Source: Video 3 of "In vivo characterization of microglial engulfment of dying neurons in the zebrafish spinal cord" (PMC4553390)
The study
The authors use a 405 nm laser to injure or kill single neurons in the spinal cord of living, anaesthetised zebrafish larvae (2–5 days old), and film how microglia, the resident macrophages of the nervous system, behave before and after.

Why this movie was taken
It combines three reporters in one fish (islet1:GFP; mpeg1:mCherry; ubiq:secAnnexinV-mVenus) around the laser ablation of one spinal neuron. Green: spinal neurons. Red: microglia; labelling is mosaic, so some microglia are invisible. Yellow: secreted AnnexinV, made throughout the fish, which binds phosphatidylserine exposed on the outer surface of stressed or dying cells. Single merged panel, 31 frames. Confocal z-stacks in this study were usually taken every 3–8 min and shown as maximum projections; the exact interval and scale of this movie are not given. Whether the first frame precedes the ablation, and which neuron was targeted, are not marked in the frames.

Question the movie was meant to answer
After a spinal neuron is laser-ablated, what do the labelled microglia do, and where and when does AnnexinV signal appear, if at all?

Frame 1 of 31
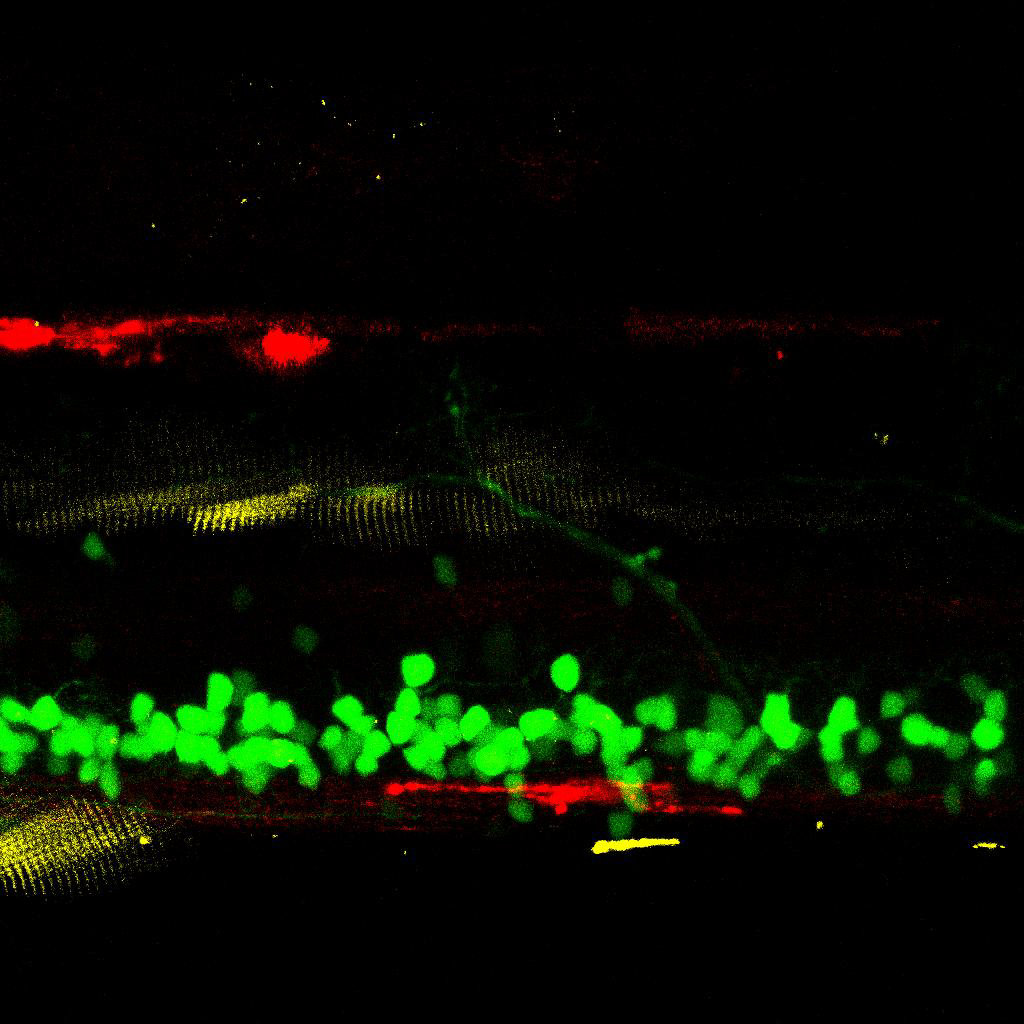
This is the spinal cord of a living larva in side view, with its neurons, resident phagocytes and a sensor for dying cells all visible. The islet1:GFP neurons, probably mostly motor neurons, pack their somata in a ventral column. Fainter, scattered GFP cells lie further dorsally, and a thin branched axon runs obliquely up from the column, probably toward muscle. In the healthy nervous system, microglia survey the tissue with their processes, and neurons keep phosphatidylserine on the inner face of the membrane. When a cell is dying, that lipid becomes exposed, where secreted AnnexinV can bind it and phagocytes can recognise it.

The ablation tests whether one injured neuron draws in microglia, and whether it exposes phosphatidylserine before or after they make contact.

At this point the neuronal column looks intact: somata are rounded and smooth, and none has an AnnexinV shell, though a few tiny specks overlie the column. The strong mVenus signal is striated, so it most likely reflects reporter made in muscle fibres rather than death. One mpeg1:mCherry cell lies stretched along the ventral edge of the column, well placed to respond. Others sit further dorsally, possibly outside the cord. This is probably a baseline or very early state, but the frame alone cannot establish that.

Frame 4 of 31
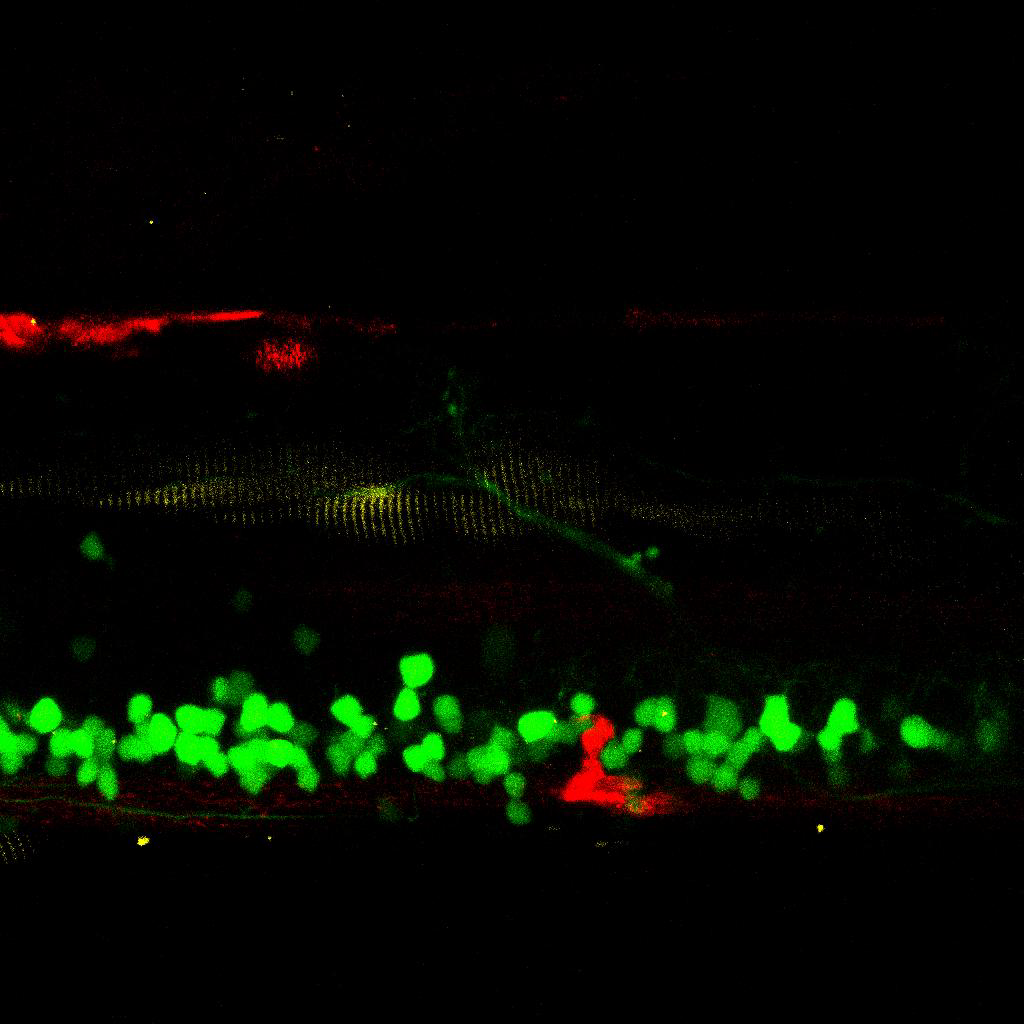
The ventral microglia has switched from lying along the cord to reaching into the neuronal column, which suggests it is responding to a local injury signal. Frames 2 and 3 repeat frame 1 exactly, so the whole change falls in one step of unknown length, probably the gap in which the laser was fired; neither the ablation nor the arm's growth was filmed. The cell's long side processes are shorter, and a compact body now sends one thick, blunt-ended arm dorsally between the somata. Such directed extension is typically driven by actin and guided by cues such as ATP from damaged cells, though no cue is visible here.

The arm occupies the place where an arched chain of bright islet1:GFP somata sat, and a bright neuron just dorsal to it is also gone, so this is the likeliest ablation site. However, a comparable group of bright somata further along the column has vanished too, uncovering dimmer cells, and the proximal axon and ventral muscle signal have faded. The imaged depth has probably changed, so GFP loss alone cannot identify the killed neuron.

No AnnexinV shell surrounds any soma near the arm; only small specks are present. The microglia is therefore in place before any clear phosphatidylserine signal, and engulfment is not yet demonstrated.

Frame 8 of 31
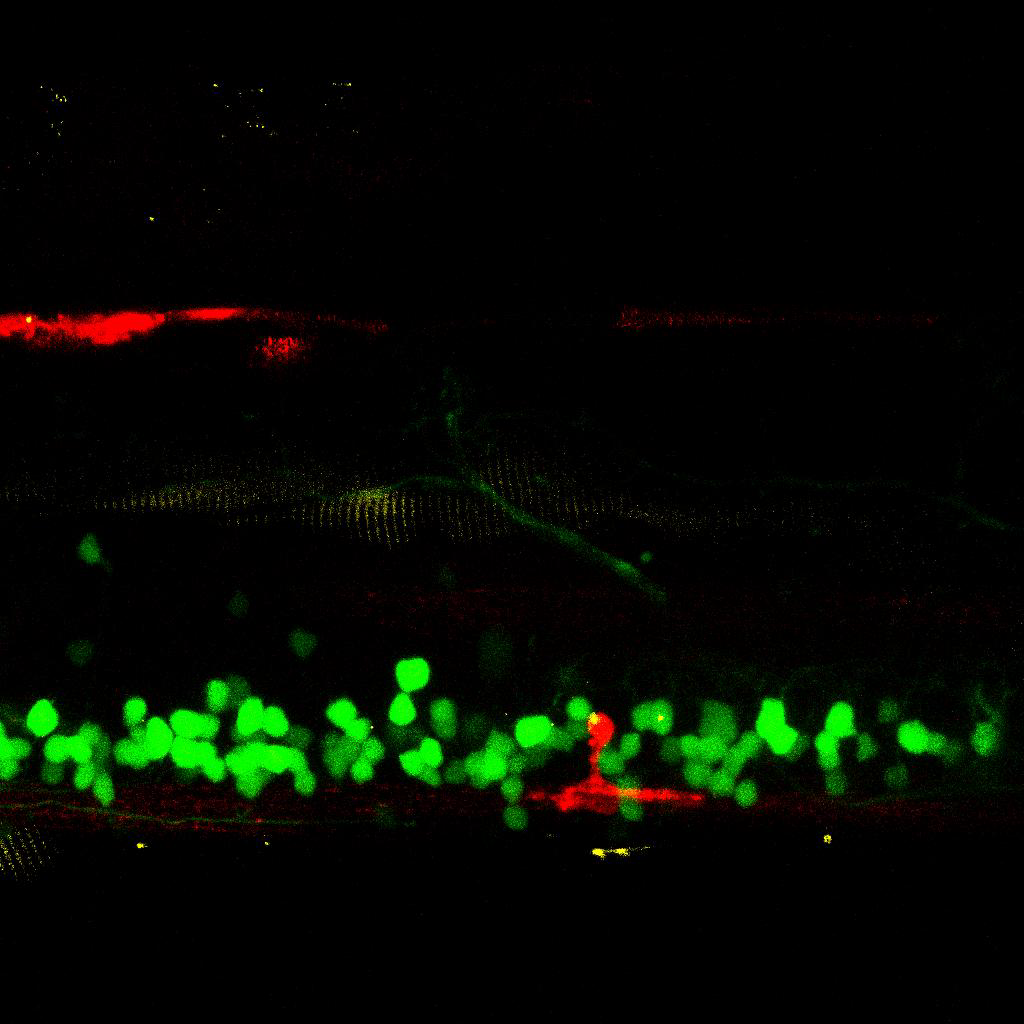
The microglia is probing the injured site with its arm, and phosphatidylserine-bearing material probably starts to appear there, which fits the start of phagocytosis. Over this interval the arm's tip first swells into a broad head with short side spikes, at its largest in frame 6, then compacts to a smaller rounded head on a narrow stalk. The head stays wedged between the same somata, so any uptake would happen through a process while the cell body stays behind. Its ventral processes extend, shorten and spread again along the cord, showing that it keeps surveying while the arm stays committed.

A small bright spot, faint in frame 7, is now clear on the dorsal edge of the head. It is brighter than the adjoining GFP soma and separated from it by a dimmer gap, so AnnexinV on exposed phosphatidylserine explains it better than mCherry overlapping that soma, although ingested GFP could look similar in this merge. It appears several frames after the arm was already in place. No complete shell surrounds a soma, so engulfment of a whole neuron remains unproven.

The proximal axon reappeared and then faded again while deeper ventral somata did the opposite, supporting a focal shift rather than degeneration.

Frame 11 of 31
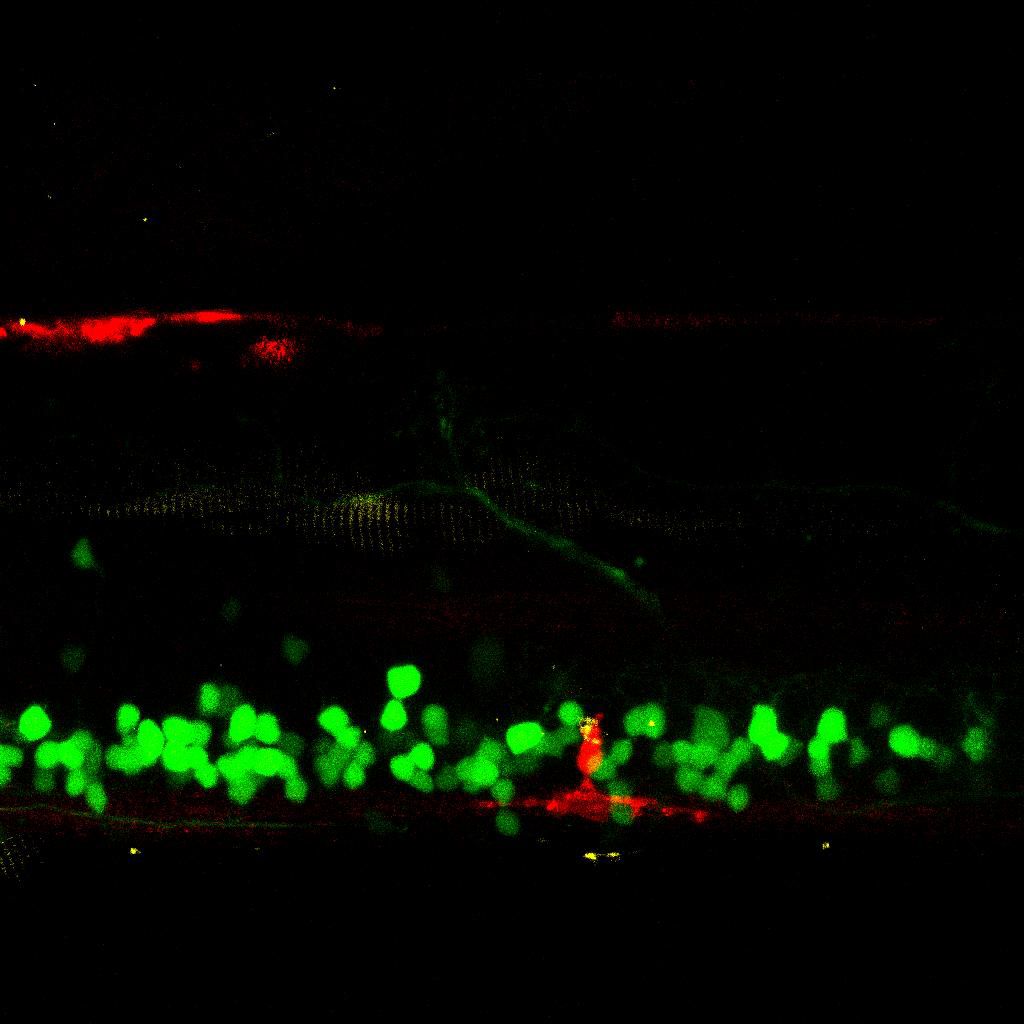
Phosphatidylserine exposure is probably building up where the microglia's arm meets the injured site, while the microglia reorganises around it. The bright spot at the tip of the arm first runs as a streak down the head, then spreads frame by frame into a granular, partly ring-like patch, still smaller than a whole soma. Because it now reaches beyond solid mCherry and the adjoining GFP soma, AnnexinV binding is a better explanation than simple overlap, and the patch probably marks membrane of a dying neuron or its fragments. Neighbouring somata stay smooth and gain no comparable signal, so the response is local.

The arm's rounded head has lengthened and its bulk now lies below the patch, with a thin extension rising beside it. This fits cargo being wrapped and drawn inward, but the merge cannot show whether the labelled membrane is inside a phagosome or still outside. A second mixed signal lower in the arm is best read as overlap: the bulk of the arm has moved across the edge of a GFP neuron that already had the same place, shape and brightness before the arm covered it. That neuron looks spared rather than eaten. The cell body stays at the ventral edge, its side processes still remodelling.

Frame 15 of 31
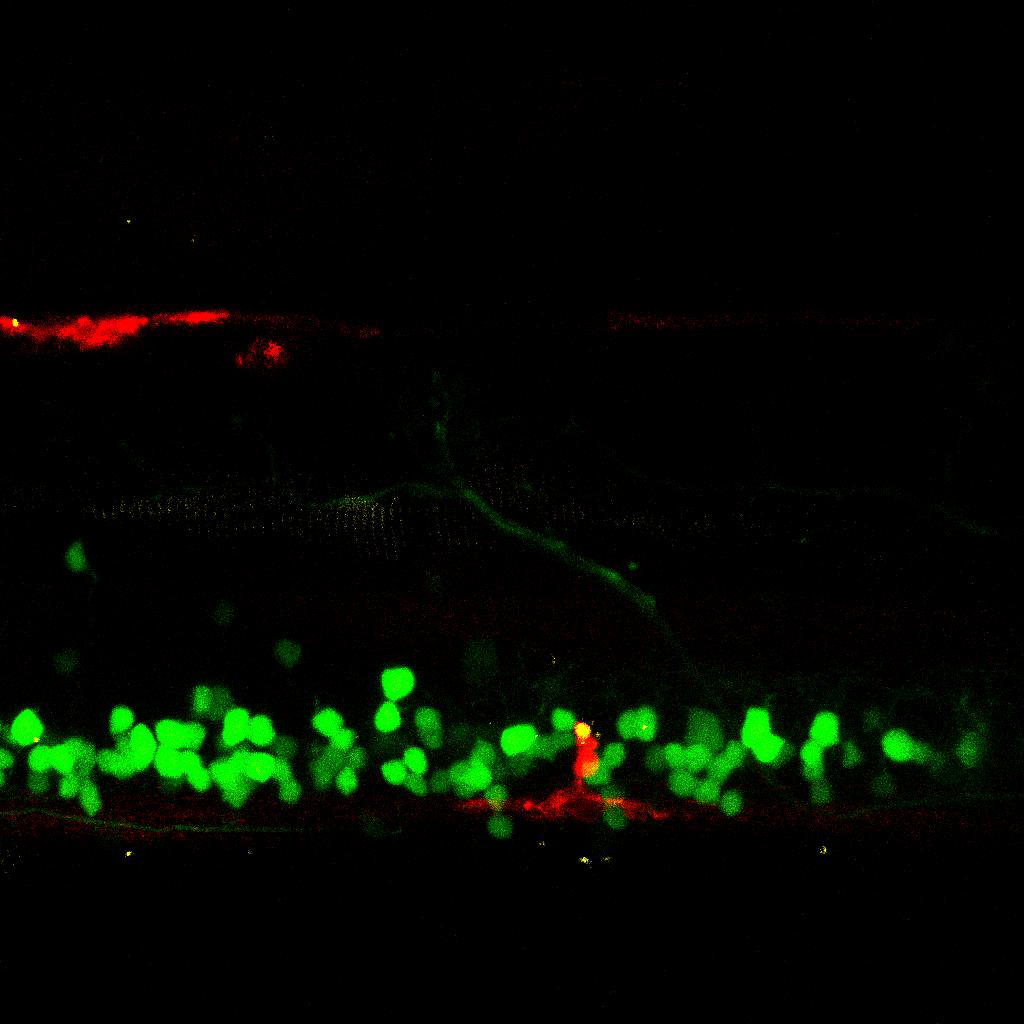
The phosphatidylserine-bearing material is probably being condensed into a single phagocytic cargo at the tip of the microglia's arm. Over this interval the granular AnnexinV patch has closed into a small ring around a dimmer centre and then filled into a bright, smooth-edged ball about half the diameter of the adjoining soma. A ring is what a probe coating the outside of one small body would give, so this is more likely a fragment or shrunken remnant than an intact neuron. The total signal changes little, so the label is being gathered together rather than newly added. The thin extension that rose beside it is no longer distinct, and the ball now sits directly on the end of the arm. This would fit a closing phagocytic cup, or a dying cell remnant shrinking by itself. The merge still cannot show whether the cup has sealed.

The ball has barely moved relative to the surrounding somata, so transport toward the microglial cell body is not yet evident. The mixed signal lower in the arm persists where the arm crosses an unchanged GFP neuron. Nearby neurons stay rounded and free of AnnexinV shells, so there is no sign of death beyond this site, while the ventral side processes continue to lengthen and shorten.

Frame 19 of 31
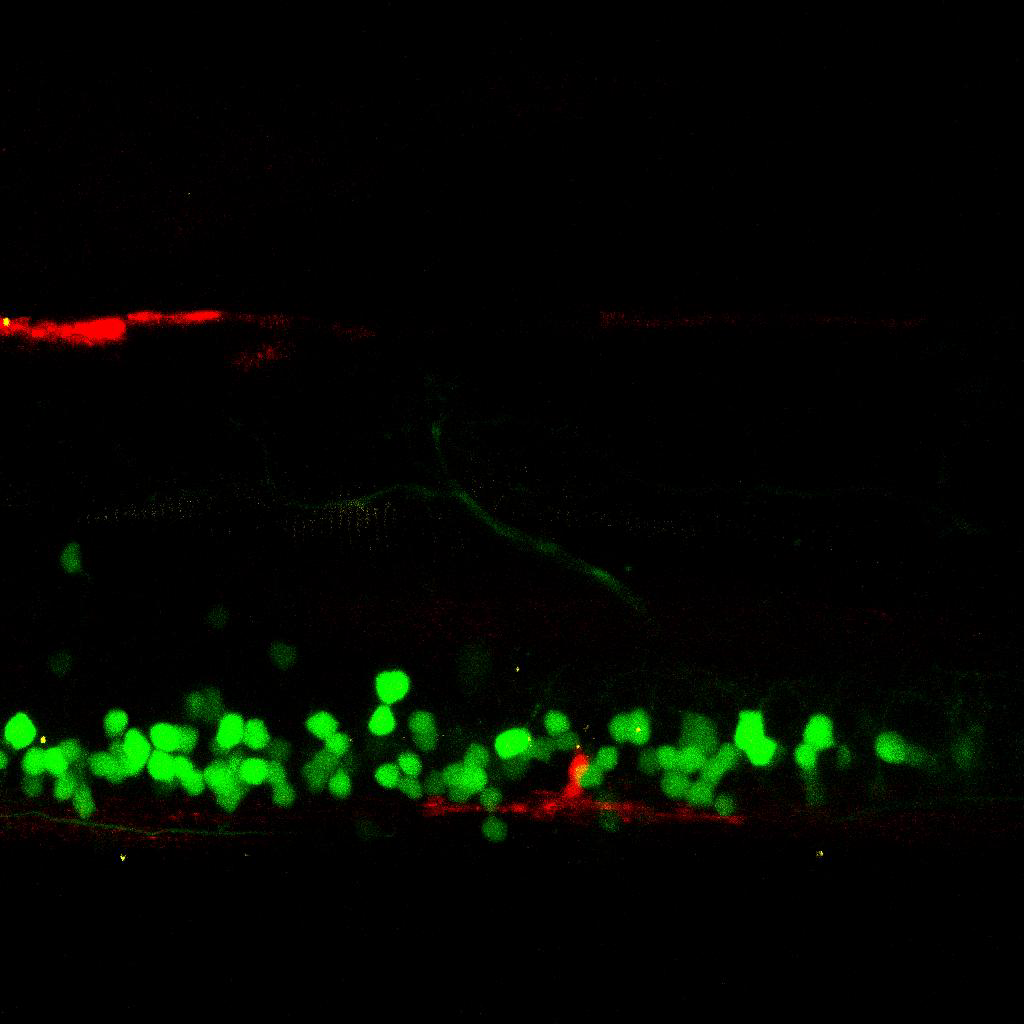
The microglia has probably internalised its phosphatidylserine-bearing cargo and begun processing it. The compact AnnexinV ball first holds near the arm's tip, then within one frame breaks into a string of patches reaching down the arm toward the cell body, with its total signal unchanged. By the next frame nearly all of that signal is gone, leaving only a few specks at and beyond the tip.

This inward shift followed by abrupt loss would fit a sealed phagosome: acidification dims mVenus, and falling calcium can release AnnexinV from the lipid. In related zebrafish work, a GFP fusion taken up from laser-injured motor neurons also vanished in the microglial phagosome between frames, in under 4 min (PMC6096729). The imaged depth does shift here, since the proximal axon returns and deeper ventral somata fade, but those somata partly recover by frame 19 while the cargo stays absent, so a focal change is a weaker explanation. No marker here reports acidity or degradation.

The arm is now shorter, tapers to a point and has lost about half its mCherry signal, while the ventral processes reach much further along the cord and keep theirs. The microglia therefore seems to be starting to disengage and resume surveillance. No nearby neuron has gained an AnnexinV shell, and the GFP neuron overlapped by the arm is unchanged.

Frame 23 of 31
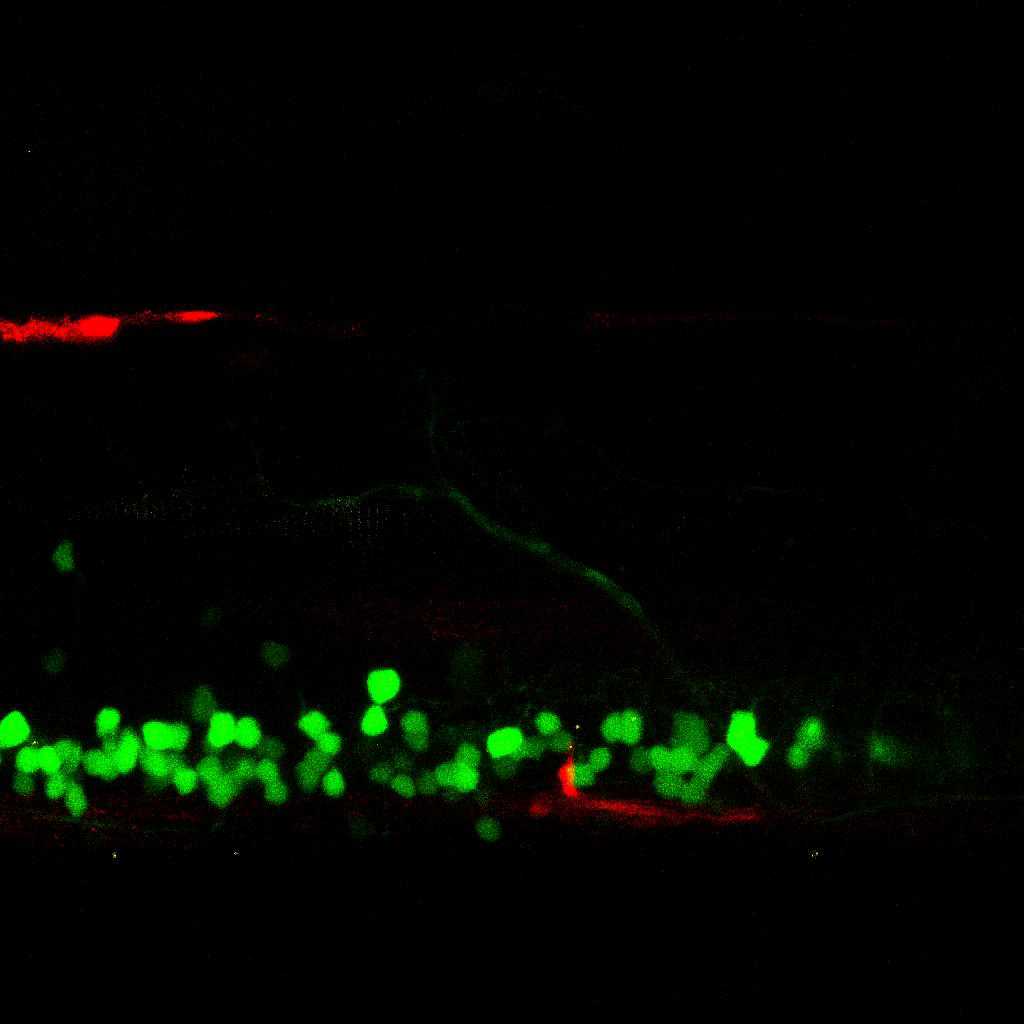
The microglia is still attending to the injured site while scaling back its arm and redistributing its surveying processes. The ventral process on one side shortens steadily back toward the cell body, while the opposite one thickens and lengthens slightly. Such asymmetric remodelling fits a cell exploring again or beginning to shift its weight along the cord. Fading of some nearby somata and return of the proximal axon point to a focal shift, which may exaggerate the loss of the withdrawn process.

The dorsal arm extends again briefly, then slims to a narrow stalk with a thread-like tip between the same somata. Its bulk keeps falling gradually, so disengagement is slow and the cell has not yet left.

The AnnexinV ball does not return; only specks near the tip remain, and the mixed patch at the arm's edge is still the overlapping GFP neuron. Deeper somata were partly back in view in frames 19-21 without the ball reappearing, so its loss is not simply depth. This lasting loss supports, without proving, internalisation and processing of the cargo. No neighbouring neuron gains an AnnexinV shell, so there is no sign of spreading death.

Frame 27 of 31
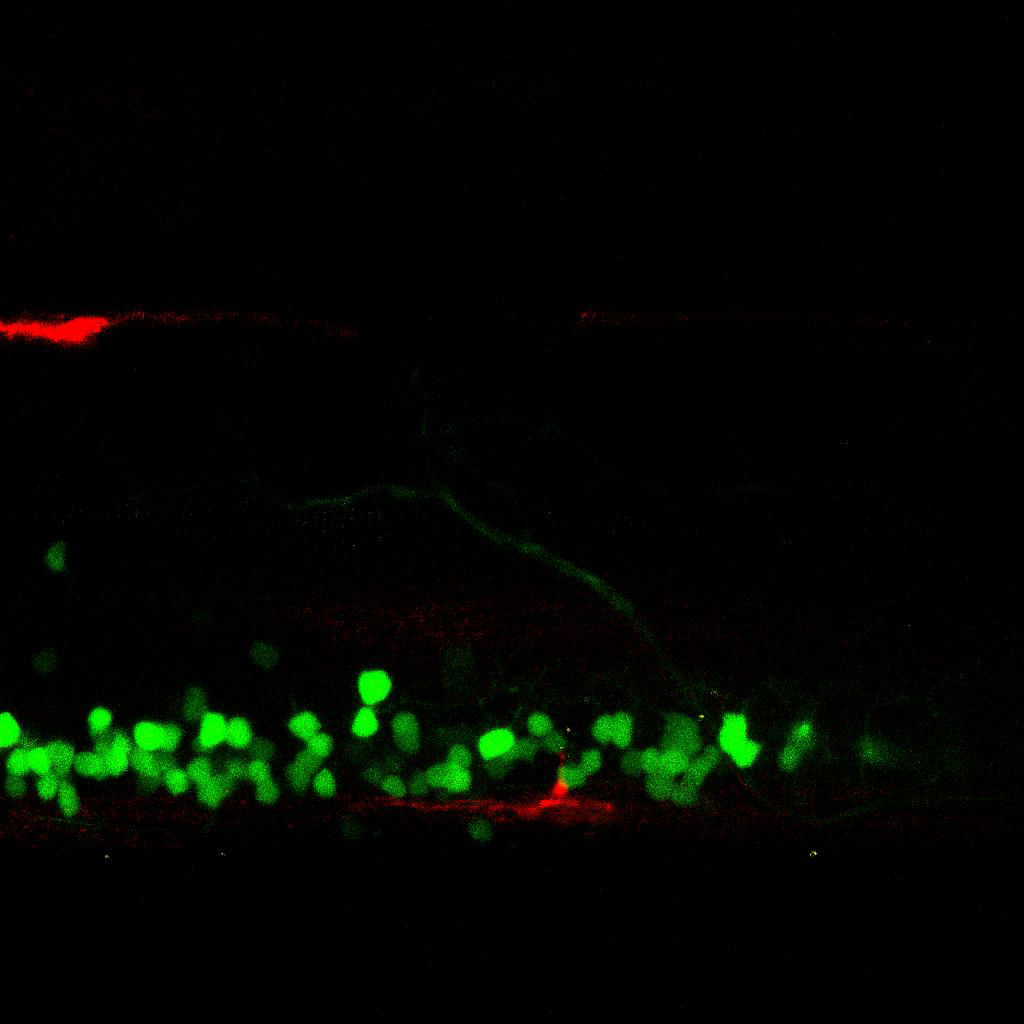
The microglia is withdrawing most of its mass from the injured site and returning to surveying along the cord. The thick part of its dorsal arm collapses toward the ventral edge, mostly within the first frame of this interval, leaving a small wedge-shaped base and a faint thread between the somata. At the same time, the ventral process that had shortened grows out again, quickly at first, while the opposite one lengthens briefly and then retracts steadily. This reversal suggests back-and-forth exploration, with membrane and cytoskeleton probably shifting between branches, and weakens my earlier idea of a directed shift along the cord. Nearby somata dim only slightly, so a focal change is a poor explanation here.

The AnnexinV ball stays absent. The mixed patch disappears from the upper arm because the arm has pulled away from the neuron it overlapped: that soma is exposed again, still rounded and GFP-bright, so it was not consumed. A few specks near the axon's exit do not outline a cell, and neighbouring neurons stay smooth and rounded, with no sign of secondary death.

